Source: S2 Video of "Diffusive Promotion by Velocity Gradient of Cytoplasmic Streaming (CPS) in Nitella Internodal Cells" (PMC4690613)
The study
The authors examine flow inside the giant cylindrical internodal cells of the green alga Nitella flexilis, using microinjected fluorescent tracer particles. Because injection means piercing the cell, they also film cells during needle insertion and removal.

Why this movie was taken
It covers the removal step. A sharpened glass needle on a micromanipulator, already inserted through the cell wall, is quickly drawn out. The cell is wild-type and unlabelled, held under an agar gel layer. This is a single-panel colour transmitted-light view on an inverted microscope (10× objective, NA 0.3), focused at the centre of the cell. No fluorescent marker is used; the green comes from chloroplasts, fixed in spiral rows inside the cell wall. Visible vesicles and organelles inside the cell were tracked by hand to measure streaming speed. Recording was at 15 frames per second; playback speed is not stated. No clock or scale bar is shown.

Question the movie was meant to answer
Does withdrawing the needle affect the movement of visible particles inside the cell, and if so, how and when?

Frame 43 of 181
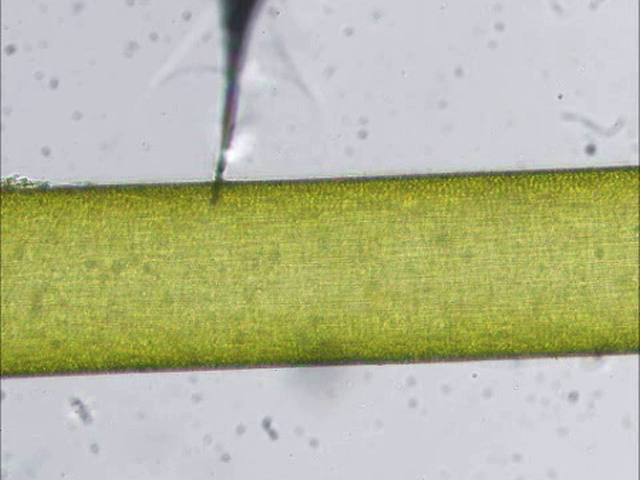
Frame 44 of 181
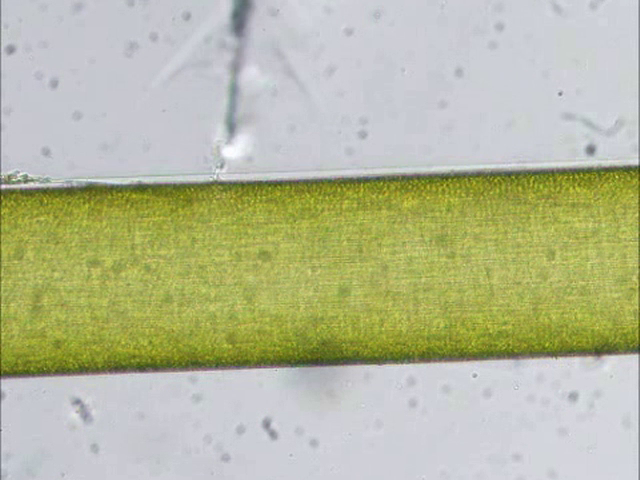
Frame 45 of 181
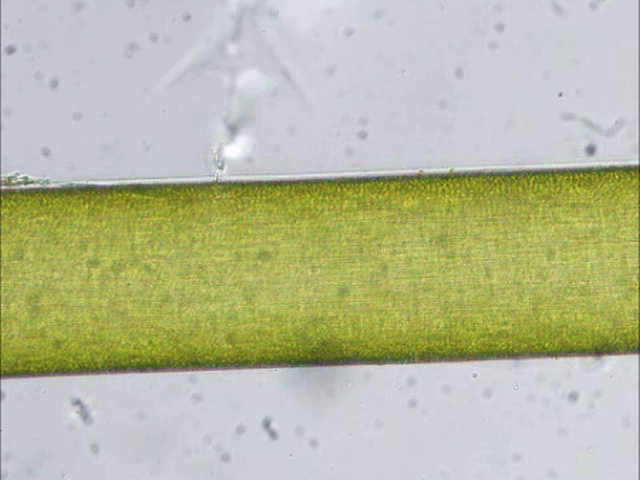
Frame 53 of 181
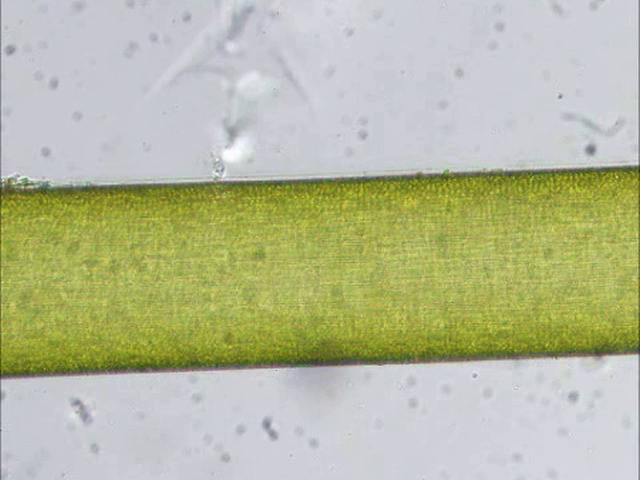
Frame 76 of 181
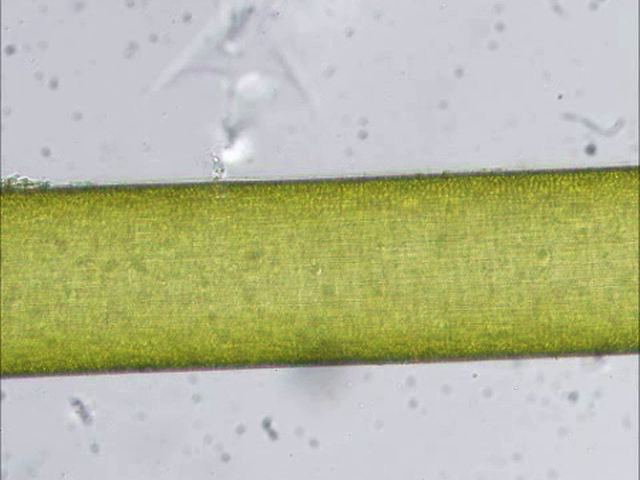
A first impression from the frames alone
Streaming survives withdrawal at baseline speed, then stops after a delay. Seen: flow continues at about baseline speed until roughly 0.8 s after withdrawal (at recording rate), halves by 1 s and falls to a fifth or a quarter of baseline by 2 s, although the wall outline shows no change. Established: in characean cells an action potential raises cytosolic calcium and freezes myosin-driven flow, and sap in so narrow a cell should lose its momentum in a small fraction of a second, so passive coasting cannot bridge the delay. Inference: the pause includes a trigger step, perhaps slow membrane depolarisation after the wound opens or after the gel resettles on the wall, followed by an action potential. The companion insertion movie is described as stopping about 0.4 to 0.7 s after piercing, so removal may act with a longer latency.

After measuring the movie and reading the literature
Streaming stops late after a needle is withdrawn
In the one withdrawal filmed, streaming in a giant algal cell carried on at most of its normal speed for roughly 0.65-0.9 second after a needle was pulled out and then collapsed, a longer lag than after the needle went in, and part of the cell contents lurched sideways at the moment of withdrawal.

What cannot be shown comes first: there is one withdrawal in one cell, no voltage or calcium record, no second withdrawal movie, and no successful formal fit of plateau against decay. The cause of the lag is therefore untested.

What is seen: streaming does not collapse when the needle leaves. Left of the puncture, 13 bodies followed across the event keep 0.75-1.24 of their own speed for about 13 file frames, with two of four intervals slightly below 1, then fall to 0.53 and 0.20 in the next two intervals. Bodies picked after withdrawal, 26 left and 45 right, show the same shape, and kymographs show the bend. Against this, 32 right-side bodies followed across the event give an uneven course with a dip to 0.33; their tracker cannot follow the jump described below. In the insertion movie of the same cell, 81 tracks hold baseline for about 4 frames and are near 0.1 by frames 10-13. The lag is longer in this one pair.

The reader missed a jolt. Between frames 43 and 44 the image pattern decorrelates right of the puncture and not left. Of 19 matched bodies on the right, 12 move left by 4-47 px, 2 stay and 5 match the other way, probably falsely; 8 of 8 at the far left are undisturbed. I first read this as sap drawn toward the hole. The counts weaken that: near the hole on its left, 3 of 5 matches move away from it, the shift fades gradually along the cell, and width does not fall. Roll, bend or refocus as the gel recoils remains a live rival. A bright band beside the wall opens at the same frame and shrinks over 12-15 frames, so the surroundings do change even though cell width does not.

Seconds are soft: every fourth S2 frame is a repeat, so 13 frames mean about 0.65 or 0.87 s, and S1 is resampled differently. The latency ratio should not be quoted as a number.

The stop is already published. The paper reports it in nine cells, at 1.3+/-0.7 s for withdrawal and 1.1+/-0.3 s for insertion, and cites an action potential. Its schematic Fig 3 draws an immediate fall, which this single movie does not follow. Freezing at the action potential is established, and some lag before firing is expected, so scatter alone could explain the longer lag. What is left as new is small: an early continuation in one withdrawal and an unreported one-frame jolt of uncertain cause. Repeating withdrawal in many cells with voltage recorded would settle both.

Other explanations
1) Ordinary scatter in spike latency. For: paper's stop times 1.1+/-0.3 s and 1.3+/-0.7 s overlap and only one pair was measured here. About 50% as the reason the lag exceeds S1's. 2) Spike starting at a distance and arriving late. Same collapse window on both sides neither proves nor excludes it. About 15%. 3) Passive coasting. Against: half the speed is lost within about 3 frames after 13 frames at 0.75-1.24. Not formally fitted, so disfavoured, not excluded. About 5%. 4) Splice or lost frames at 43/44 producing the jolt. Against: 8 of 8 bodies at x<150 run straight through with no gap. About 7%. 5) Cell roll, bend or refocus producing the jolt. For: gradual shift along the cell, sharper bodies on the right after withdrawal, gel recoil at the same frame. Against: chloroplasts shift only about 0.5 px. About 30%. 6) Motors stop early but suction keeps contents moving. Left bodies keep flowing away from the hole at near baseline, which speaks against it. About 5%. 7) Resampling artefact making the lag. It alters seconds, not the order plateau-then-collapse; S1's true frame mapping is unknown, so the latency ratio is uncertain.

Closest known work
Nearest: PMC4690613, the source (opened). Same: stop after withdrawal, about 1.3 s, action potential. Left as new: the early continuation in this one movie, its longer lag than the insertion movie, and the jolt. PMC4958633 (opened at passages): streaming freezes at the action potential; no needle withdrawal in those passages. PMC6387969 (opened at passages): Nitellopsis action potentials of 4-7 s; its references list Kikuyama et al. 1993 on cessation of streaming (title seen truncated, not opened). PMC5640205 (opened at passages): glass needle puncture and withdrawal in Chara, external pH measured, streaming stop not timed in those passages; its references list Shimmen and Ogata 2013 on turgor pressure turned into electrical signals (title only). Older primary papers are outside the open library, so an earlier report of the lag cannot be ruled out.

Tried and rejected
Automated linking gave many false tracks on chloroplast texture. A strict centroid tracker kept only five S2 bodies and its plateau/decay fit failed. Right-side pre-seeded tracks (n=32) set aside because the tracker cannot follow the jolt; numbers reported. Splice suspected, then disfavoured. Cell shrinkage not found above 0.7 px. Convergence on the hole from both sides was expected under pressure release and came out against it: 3 of 5 near-hole left matches move away. File clock found resampled.

